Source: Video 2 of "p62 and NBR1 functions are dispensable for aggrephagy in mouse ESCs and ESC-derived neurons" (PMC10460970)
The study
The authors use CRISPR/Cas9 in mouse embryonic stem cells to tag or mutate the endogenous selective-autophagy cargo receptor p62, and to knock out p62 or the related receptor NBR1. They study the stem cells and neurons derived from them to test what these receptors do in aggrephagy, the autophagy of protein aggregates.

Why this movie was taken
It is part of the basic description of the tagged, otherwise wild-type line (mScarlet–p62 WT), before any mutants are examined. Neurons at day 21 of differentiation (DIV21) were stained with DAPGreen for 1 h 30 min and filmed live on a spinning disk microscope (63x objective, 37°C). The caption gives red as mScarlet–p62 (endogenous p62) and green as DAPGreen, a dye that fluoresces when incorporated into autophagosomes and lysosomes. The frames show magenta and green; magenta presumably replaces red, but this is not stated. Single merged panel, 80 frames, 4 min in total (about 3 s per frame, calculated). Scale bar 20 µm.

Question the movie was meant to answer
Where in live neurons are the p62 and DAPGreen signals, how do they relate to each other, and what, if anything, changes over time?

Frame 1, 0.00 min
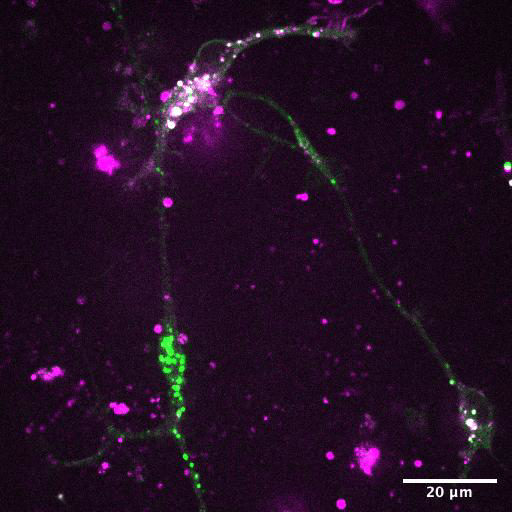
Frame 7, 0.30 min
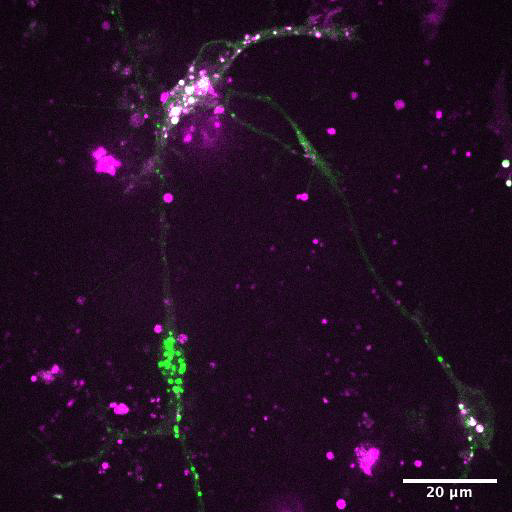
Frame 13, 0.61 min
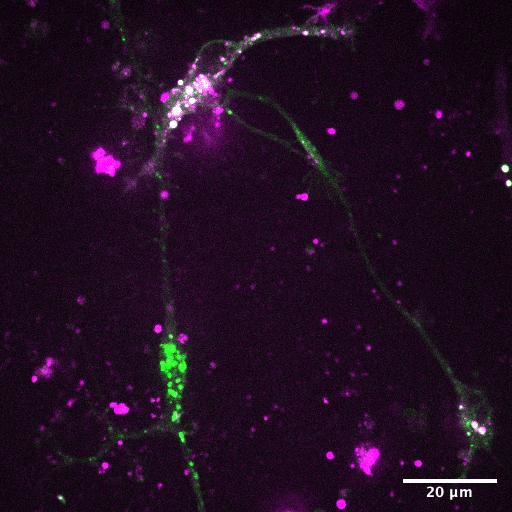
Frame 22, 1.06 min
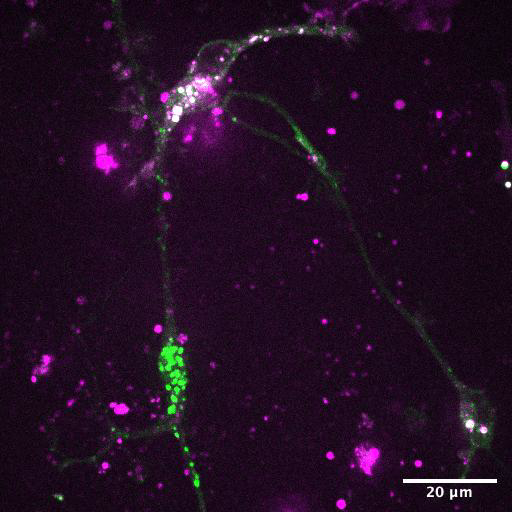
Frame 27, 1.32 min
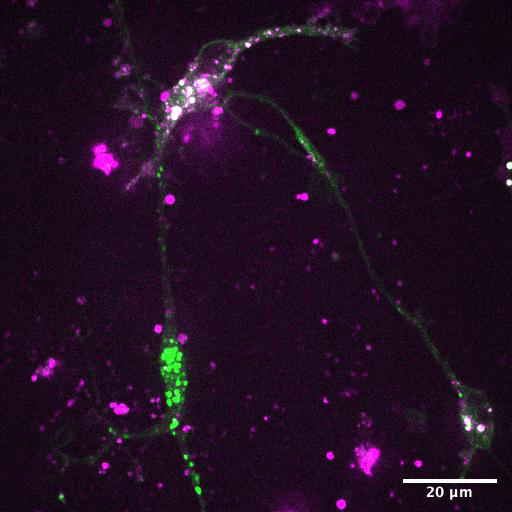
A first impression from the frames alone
A dense DAPGreen vesicle store with almost no p62 lies near a soma rich in p62-DAPGreen puncta. Seen: dozens of bright DAPGreen vesicles fill a spindle about 20 µm long with little mScarlet throughout, while the upper soma and thick process mainly hold puncta with both signals. Known: DAPGreen also marks late autolysosomes, and p62 is degraded with its cargo. Inference: the swelling could be a pool of mature degradative organelles, autophagosomes with cargo that does not use p62, a swollen neurite where organelles stall, or the small soma of a cell with low p62 expression. No clear vesicle-free nuclear area is visible, which weakens but does not exclude the soma reading.

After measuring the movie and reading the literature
A neurite swelling full of p62-poor vesicles
In one live culture of neurons, a single swelling on a thin process is packed with vesicles that take up an autophagy dye but carry little of the cargo receptor p62, while dye-positive vesicles in the two nearby cell bodies carry plenty.

What decides this finding was not imaged: there is no nuclear, LAMP1, LC3 or axon marker, so whether the structure is a swollen neurite or a small cell body stays open.

What is seen is clear. One spindle, roughly 5 by 15-20 µm, on a thin process below the upper soma is packed with DAPGreen vesicles that carry little mScarlet-p62. The magenta-to-green contrast at dye peaks is 0.19 in this 1 swelling and 0.85 and 0.96 in the 2 somata of the field. The file is compressed and single pixels mislead, but block averages agree (slope 0.02 against about 0.87) and soma-like magenta added to the spindle survives re-compression. A small p62 content per vesicle would be missed.

Two facts change the first reading. The spindle's diffuse magenta (41.1) matches the right soma's (41.6) and exceeds background (29.7), which speaks against a cell without tagged p62, though thickness, autofluorescence or bleed-through could contribute. And 3 of 3 other thin-neurite regions are also p62-poor (0.22, 0.30, 0.43), as the paper's plots suggest: about 57% of DAPGreen particles overlap p62 in cell bodies and about 30% in processes.

The bright mass moves about 3.8 µm away from the soma in 4 min while debris stays put in the kymograph. Two tracked green vesicles enter from the soma side at about 0.8-0.9 µm/s. Against a simple sorting story, a magenta object also creeps toward the swelling, and some somata of the mutant lines hold many low-ratio vesicles (21-29%).

I favour a moving neurite swelling that collects p62-poor endolysosomal or autophagic organelles (45%), over the small soma of another cell (35%). The latter is supported by an untagged lookalike in Fig 1A and by the movement, and opposed by the missing nuclear void. Full degradation of p62 in mature lysosomes is weakened (12%): red fluorescent protein tends to persist in lysosomes and free mScarlet appears on the paper's ESC blot, though its persistence in these neurons is untested.

A close match occurs in 1 of 4 other movies (V3, one cluster, 0.22); V5 is intermediate, V1 and V4 lack it. The authors print the V3 cluster in Fig 1A, without comment in the text I read. Lysosome-filled, dynamic axonal swellings are known in JIP3-deficient neurons. What remains new is one p62-poor, dye-defined example in an unperturbed line. A nuclear stain with LAMP1 and LC3 would decide.

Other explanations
1. Small soma of a second cell with low mScarlet-p62 or little p62 in its vesicles, about 35%. For: close resemblance to an untagged parental DAPGreen cell in Fig 1A; similar green-only cell or swelling in V3; movement of the mass. Against: diffuse magenta like the right soma's, no visible nucleus. Vesicle traffic does not decide, since the process could belong to either cell.
2. Mature autolysosomes with p62 already degraded (the first reader's lead idea), about 12%. For: DAPGreen overlaps LysoTracker in Fig S2D. Against: mRFP resists lysosomal proteolysis and accumulates; Fig S1F shows free mScarlet in ESC lysates, so red should remain. Persistence of mScarlet in these neurons was not tested.
3. Autophagosomes with cargo that does not use p62, about 5%. Not separable from endolysosomes here; DAPGreen puncta persist in p62 KO neurons (Fig S4A).
4. Compression, saturation or channel masking, about 3%. Block slopes, the spike-in and co-positive somata in the same frames argue against it. The bleaching check used near-saturated debris and is uninformative.

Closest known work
Nearest: PMC8748971 (opened by keyword): JIP3 KO human neurons form lysosome-filled axonal swellings that form and resolve. Same: vesicle-packed, changing swelling. Differs: knockout, LAMP1 lysosomes, p62 not mentioned in returned passages. Left as new: one dye-defined, p62-poor example in an unperturbed tagged line.
PMC10460970 (source, opened): same line and dye; quantifies DAPGreen particles without p62 by compartment, not this swelling.
PMC13734103 (preprint, opened by keyword): anterograde axonal lysosomal vesicles are less degradative than somatic ones. No p62 or DAPGreen in returned passages.
PMC9385206 (opened by keyword): mRFP accumulates in lysosomes; bears on rival 2.
PMC5947577 (abstract only): DAPGreen brightness is nearly constant through autophagy.
PMC5235353 (abstract only): amphisomes accumulate at axon terminals in Alzheimer's models.

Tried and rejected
Single-pixel red view: chroma-block noise, replaced by block averages. First kymograph path strayed off the process at y 150-240; redone with waypoints. dM above 20 as a p62-positive threshold: compression noise alone could pass it (74% of swelling detections), so ratios and slopes were used. Numerical drift check: crop held part of the scale bar; static debris lines in the kymograph used instead. Magenta spot at the swelling's lower end (y about 415): stationary for all 80 frames, so taken as debris and not as a double-positive vesicle; this corrects my first submission. First vesicle track: its first two points (frames 29-30) fell on or beside a magenta bead and were discounted. Search for tagged p62 in axonal autophagosomes: no closer match in titles and abstracts.

